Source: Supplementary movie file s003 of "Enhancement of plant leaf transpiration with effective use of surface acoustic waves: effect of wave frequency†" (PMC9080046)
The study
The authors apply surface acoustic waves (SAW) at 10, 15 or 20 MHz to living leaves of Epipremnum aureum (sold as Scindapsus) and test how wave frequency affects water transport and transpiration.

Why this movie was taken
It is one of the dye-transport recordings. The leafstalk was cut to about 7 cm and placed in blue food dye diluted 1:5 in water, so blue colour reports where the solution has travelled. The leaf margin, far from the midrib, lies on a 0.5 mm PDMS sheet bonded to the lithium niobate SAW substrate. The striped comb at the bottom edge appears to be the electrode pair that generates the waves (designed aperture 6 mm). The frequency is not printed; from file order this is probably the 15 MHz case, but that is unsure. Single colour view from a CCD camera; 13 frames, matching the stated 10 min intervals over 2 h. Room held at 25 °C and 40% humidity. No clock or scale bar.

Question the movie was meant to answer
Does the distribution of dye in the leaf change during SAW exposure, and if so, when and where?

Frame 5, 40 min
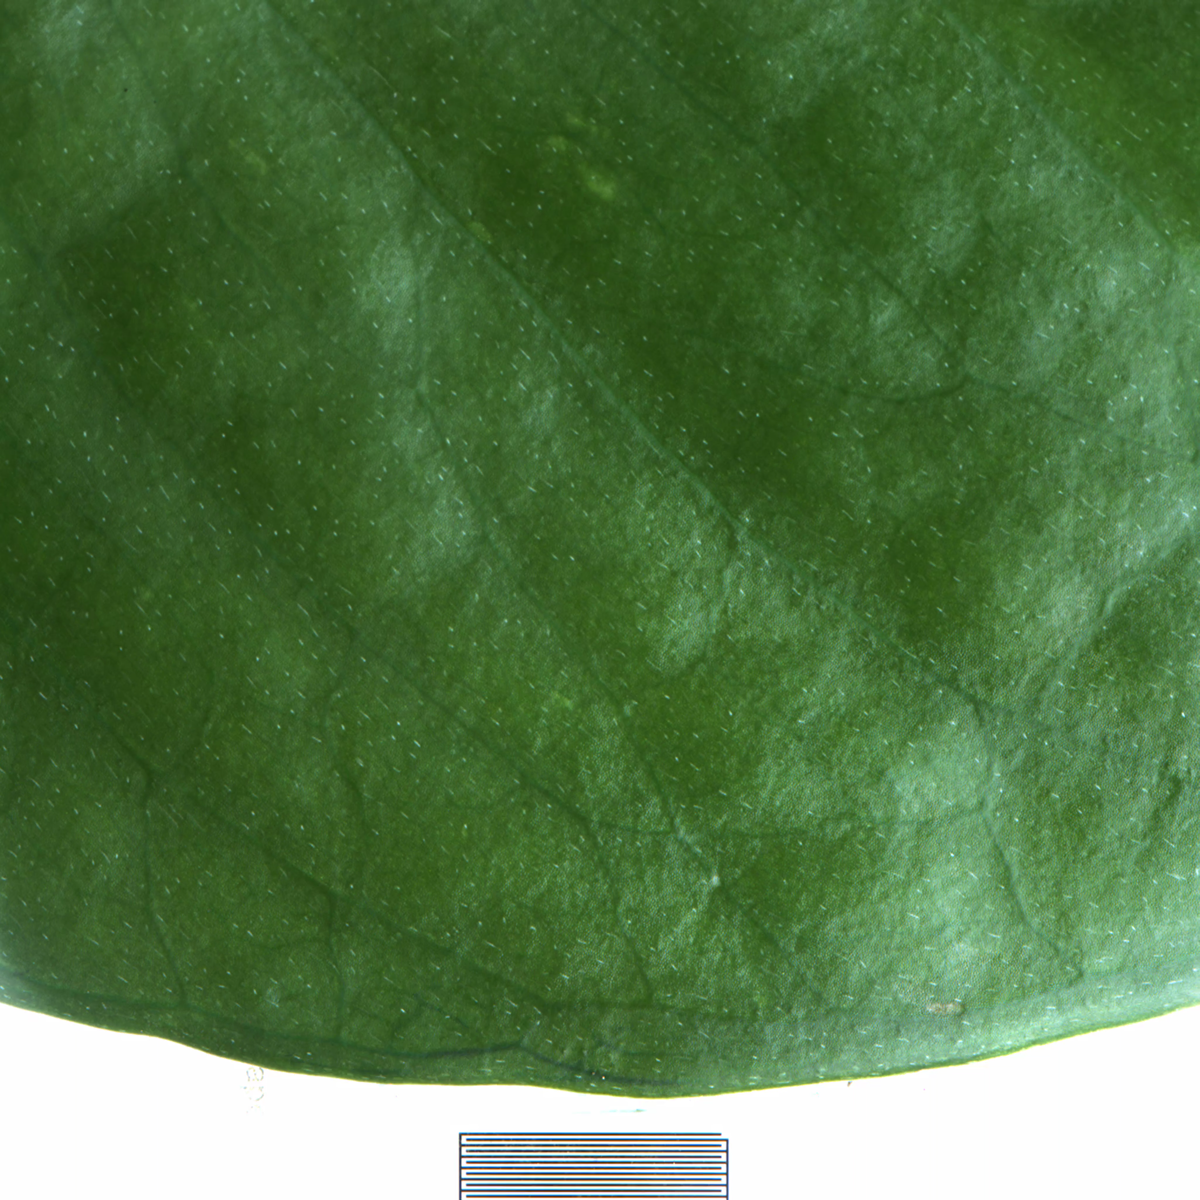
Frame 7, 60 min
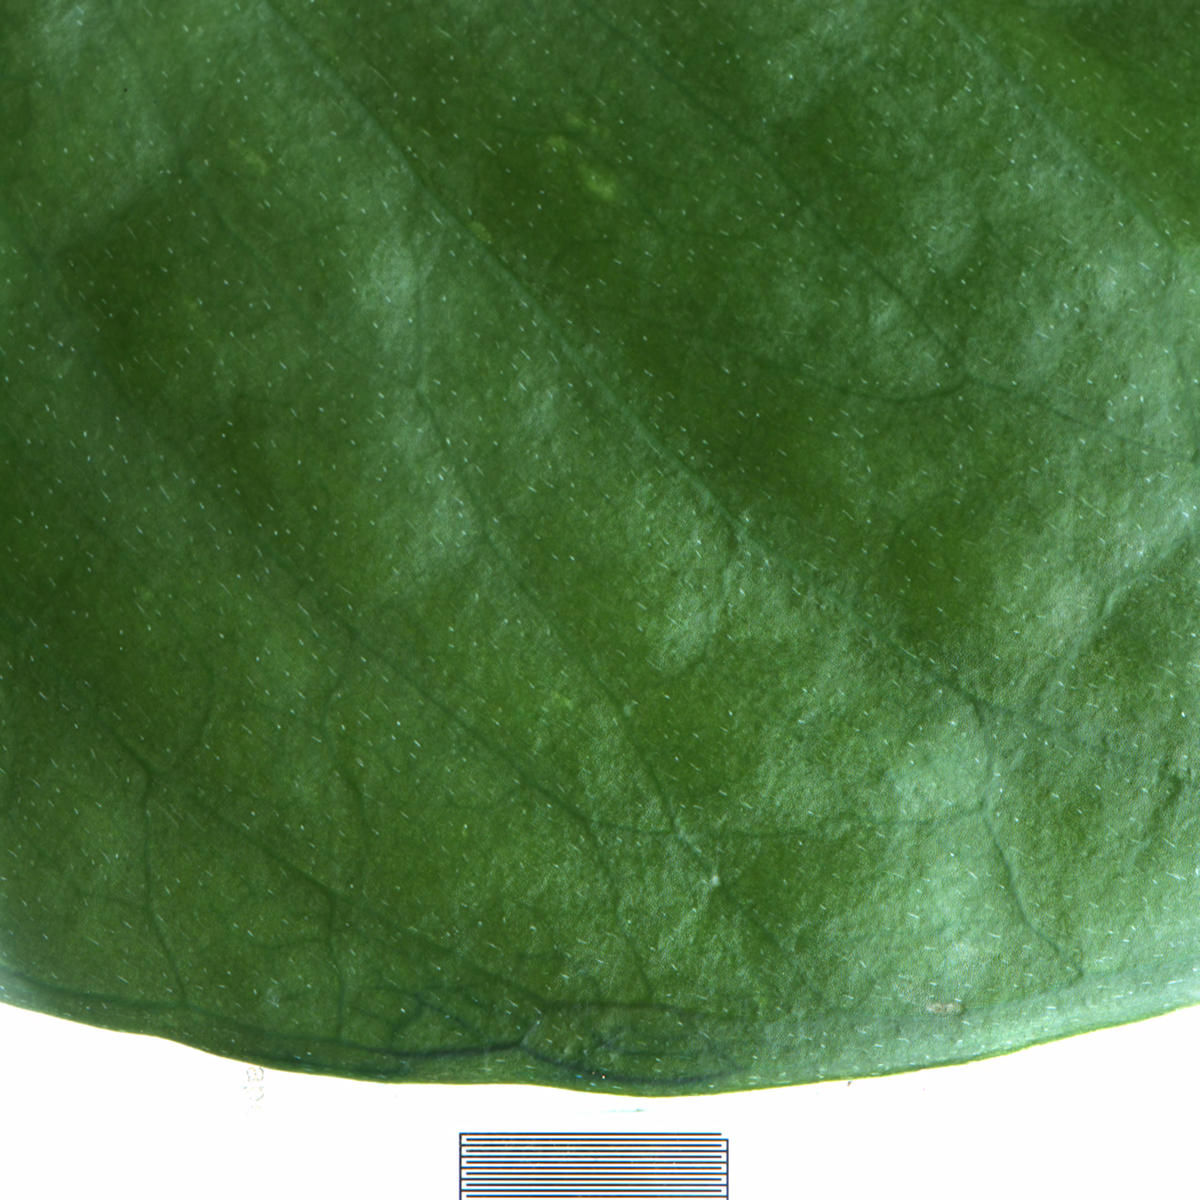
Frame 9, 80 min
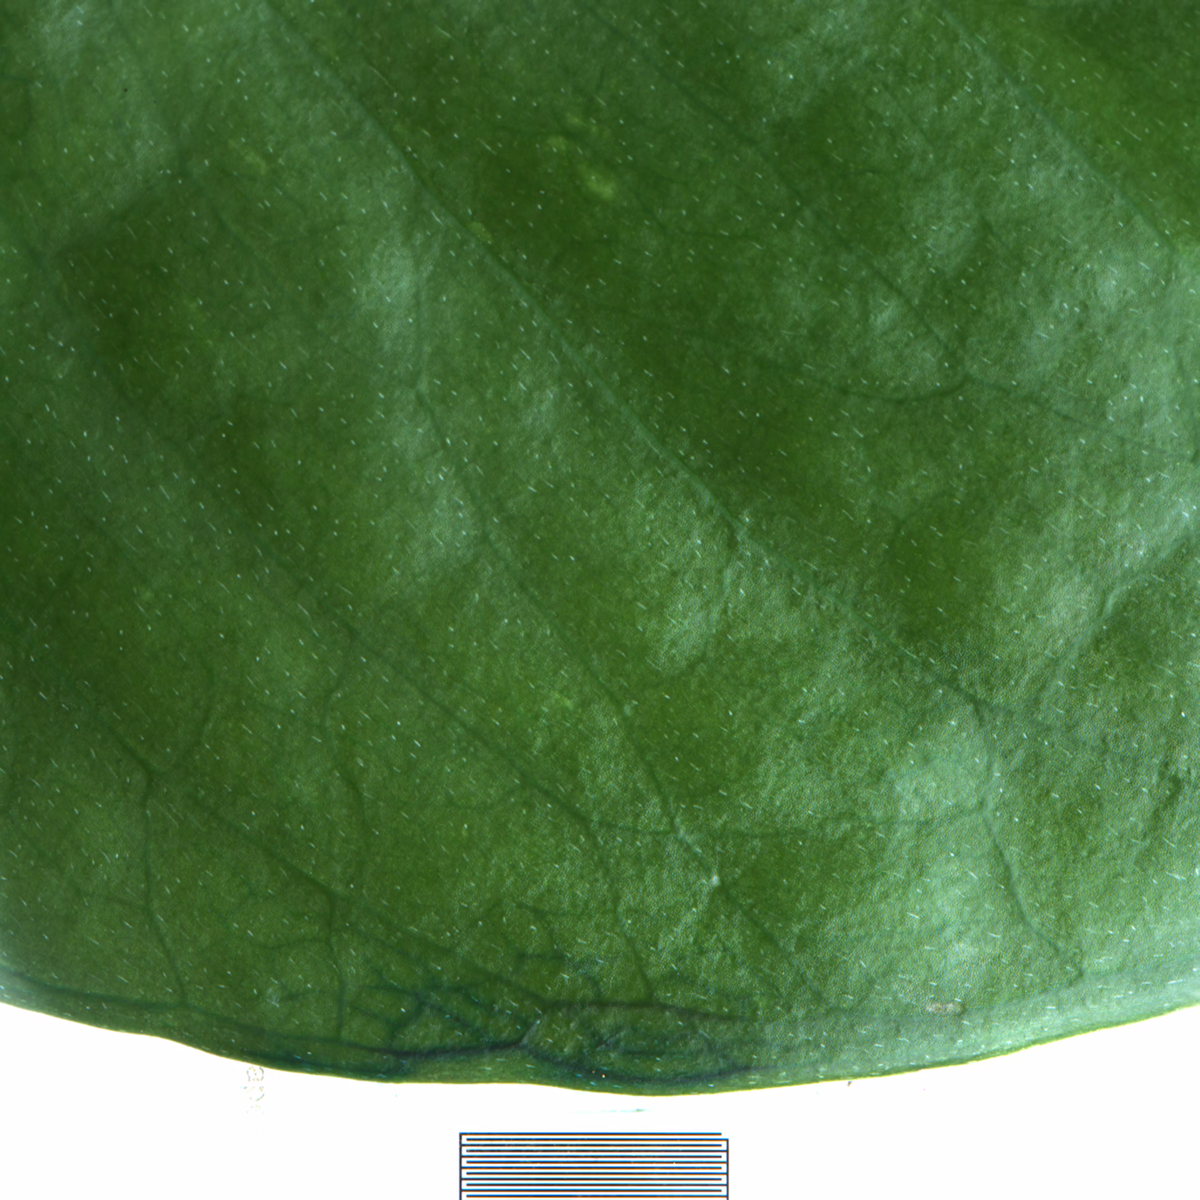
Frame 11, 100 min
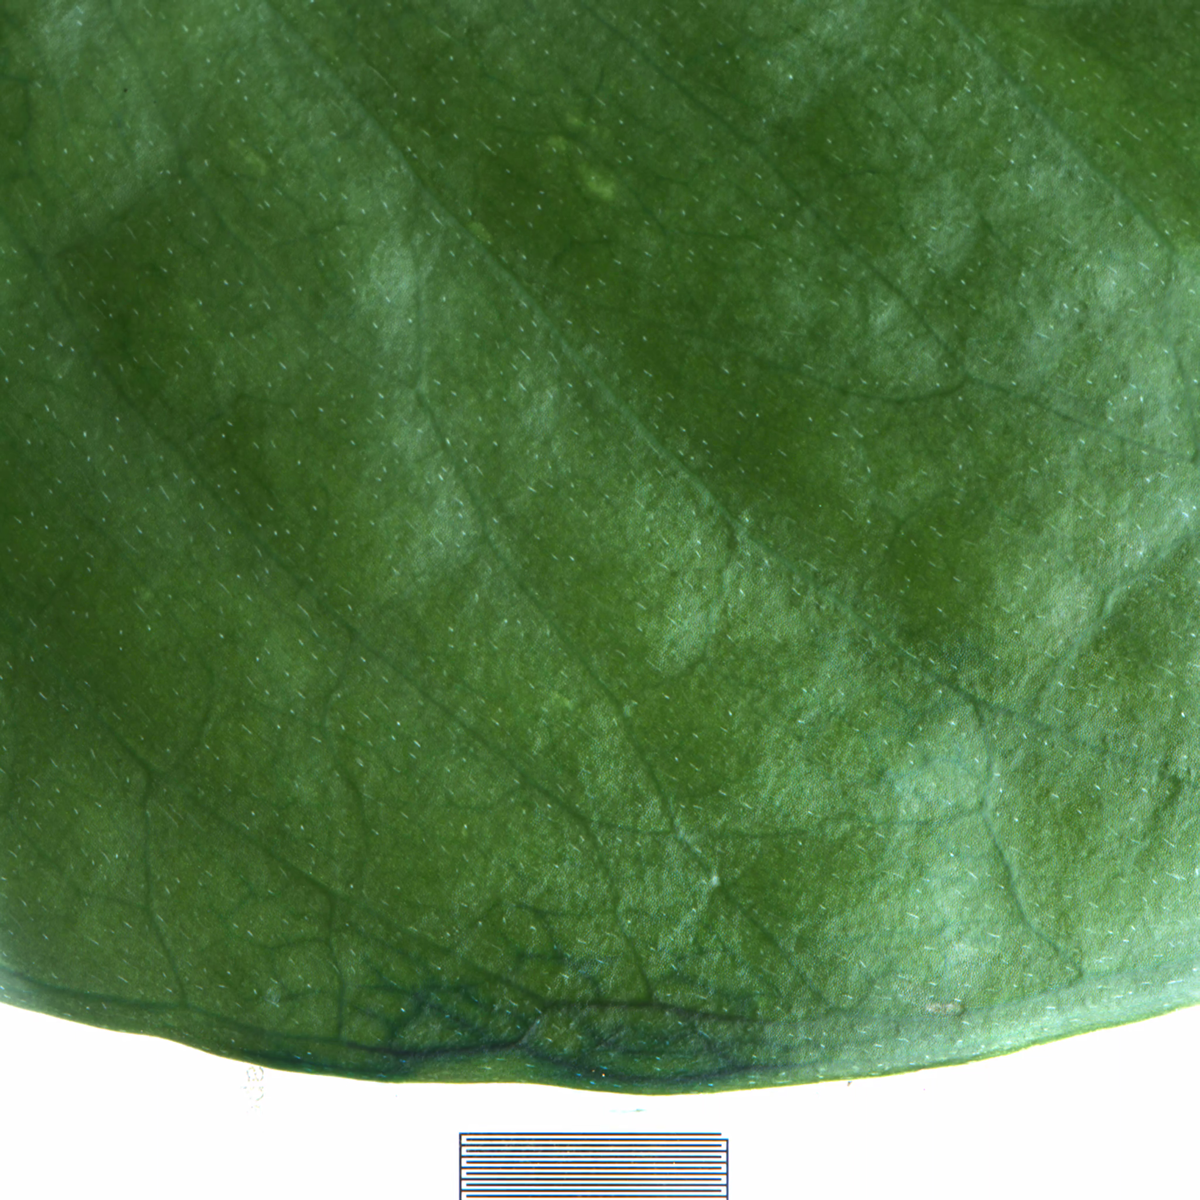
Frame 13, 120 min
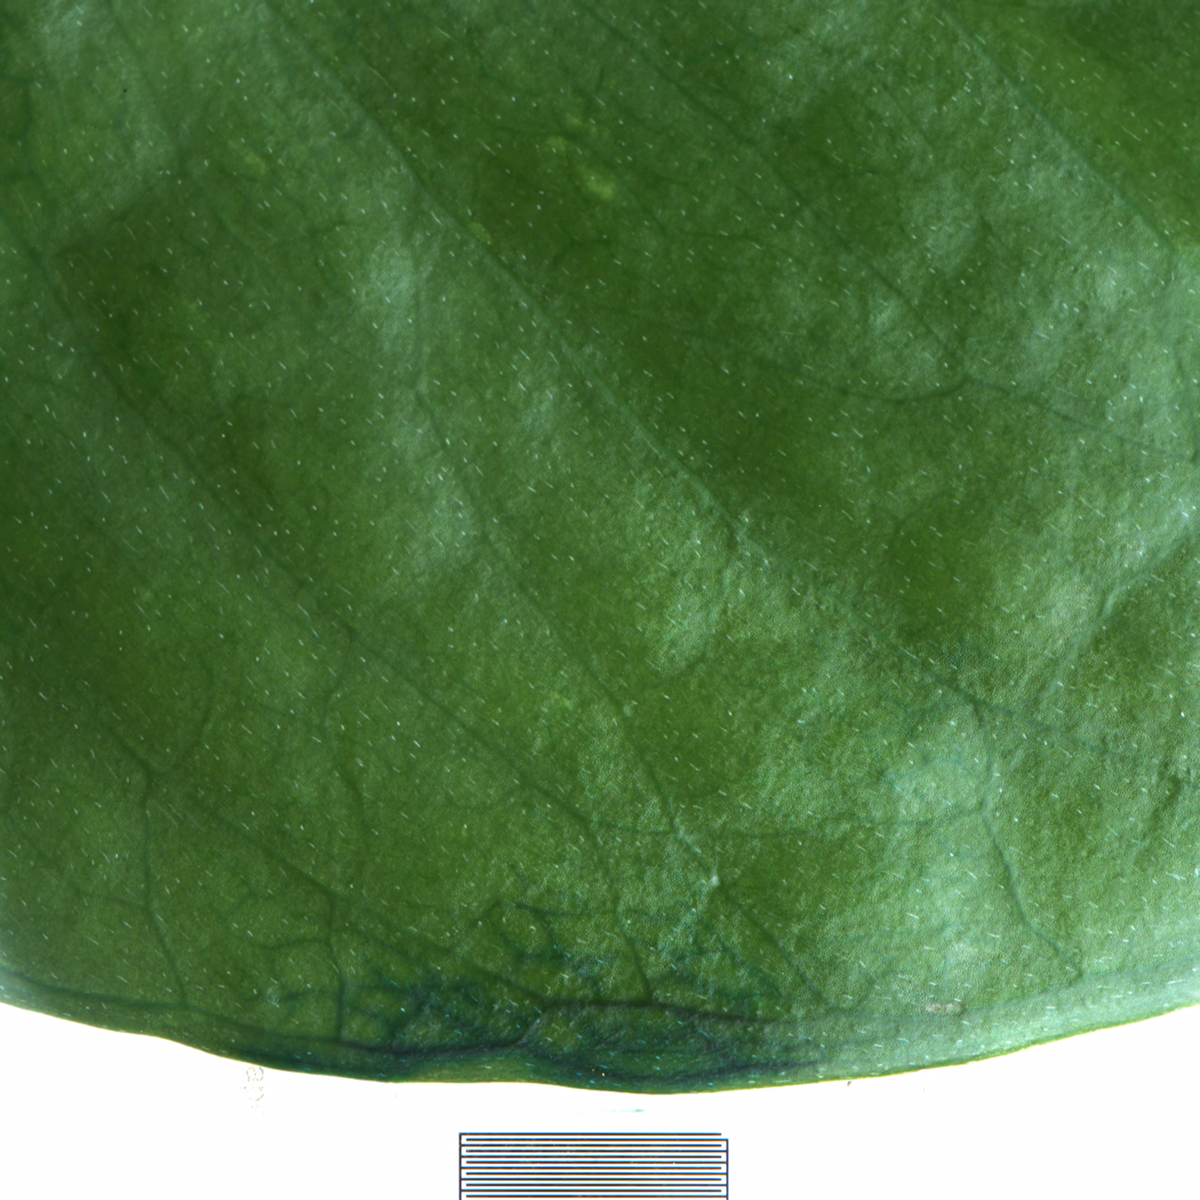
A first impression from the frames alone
Two-phase dye behaviour: feeding veins plateau by about 20 min, while terminal veins beside the electrodes keep loading after a lag. Seen: the vein network becomes visible across the blade at 20 min and upstream veins then change little. A marginal segment opposite the electrodes starts to darken at 30 min, is clear at 40 min, and its mesh deepens to 120 min. Known: dye held back at vein endings concentrates as water leaves. Inference: the later phase reports cumulative local outflow and retention rather than dye arrival, so the rate of darkening per vein could serve as a local flux map. The lag could be the time needed to concentrate dye, or the onset of a slow tissue response such as warming or stomatal opening.

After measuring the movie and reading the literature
Dye fills veins fast, then builds near electrodes
In one leaf, blue dye gave the larger veins most of their final colour between 10 and 20 minutes, while the leaf edge near the acoustic electrodes darkened later and for two hours; dye left behind by evaporating water would explain this, and an earlier paper on the same technique already described it.

There is no dye movie without SAW, and each frequency has one leaf, so what causes the late darkening is inferred, not shown. What can be seen is when different veins colour.

A cut leaf drinking dye should colour its through-flowing veins to about bath strength and then stop, while tissue that loses water and keeps dye should go on darkening. In the main movie, nine traced feeding or branch veins show no dye at 10 min and a step at 20 min. Eight of nine have reached at least 64% of their final contrast by then, but only two of nine 80%; most drift up until about 60 min. So 'plateau by 20 min' is approximate. Near the electrodes the picture differs: in an automatic count, 32 of 33 vein segments had reached under 40% of their 80 min gain at 20 min, against 27 of 141 remote segments. These segments share one leaf, and nearness is confounded with being a small, marginal vein. Late on, vein contrast levels off at least partly because flanking tissue stains, while zone absorbance rises to 120 min. The lag is soft: onset is 17 to 37 min depending on zone and reference.

Local marginal loading recurs in both other movies, with different timing. In s002 the near-remote timing difference is weak. In s004 it is clearer, but the dark spot lies left of the electrodes, feeding veins level only after 50-60 min, and a compartment farther away gains more than the near zone. The early plateau is thus particular to this leaf.

Retention of dye where water leaves fits best. Weighing shows more water loss with SAW (Fig. 5B), but not in these dye leaves. Slow warming is a poor explanation, since the device surface is at temperature within 10 min (Fig. S4B). Stomatal opening, edge damage and ordinary marginal loading remain open. Per-vein contrast is not a usable flux map without calibration.

Little is new. The source paper says main veins stain by 20 min and small veins follow, plots the 30 min delay, and says evaporation leaves dye behind. Gomez et al. 2017 stated both phases for the same technique, in rose: large bundles within 2 min, then tissue signal that accumulates and integrates as water evaporates, with a rate ratio as relative transpiration. What is left is vein-class timing in one leaf and a caution that the delay may largely be dye arrival. I rate it ordinary and already known.

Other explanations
1. Slow warming as the lag. Against: PDMS surface at about 30.5 C within 10 min (Fig. S4B); leaf temperature not measured. Under 10%.

2. Slow stomatal opening as the lag. Not testable here. Lag after arrival is only 0-17 min at 10 min sampling and integration from pale dye suffices. The authors say weight loss was immediate, but sampled every 30 min. About 15% as a contributor.

3. Ordinary vein-order or marginal loading without SAW. For: distance from electrodes is confounded with vein order and margin; 27 of 141 remote segments are also late; compartments away from the electrodes load in s002 and s004. Against: far-left and far-right margins of the main leaf do not load comparably. About 25-30% as main cause, likely a contributor.

4. Acoustic or heat damage at the edge letting dye flood tissue. Not separable from retention here. About 10-15%.

5. Drift or lighting artefact. Rejected by registration and local contrast.

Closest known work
Nearest: PMC5374464 (Gomez et al. 2017; opened). Same: SAW through PDMS on a cut leaf fed dye; fluorescein in large bundles within 2 min, then slow entry between veins that 'accumulates and integrates over time as water evaporates'; more at the SAW site; rate ratio (dI/dt)/(dI_ref/dt) as relative transpiration; E. aureum also tried. It found little to no effect of 30 C heat in rose. Different: mainly rose, tissue spots rather than vein classes, 20 min for fluorescence.

PMC9080046 (source; opened): lag plotted, retention stated, no vein-class comparison.

Left as new: only the vein-class timing in one leaf. Canny's 'sumps' are recalled from memory; checks did not return that work, so it is a lead and not a test.

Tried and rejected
Log(G/R) index: falls after 80 min in the darkest mesh, so red contrast used. Raw region intensity: brightness drift, so referenced. A single lag value: shifts about 10 min with reference. Strict plateau at 20 min: only 2 of 9 traces reach 80%. General near-remote rule across leaves: weak in s002. Slow warming: Fig. S4B. Per-vein contrast as flux map: fails as flanks stain. s004 after 80 min: position jump at frame 10, late vein contrasts not trusted.

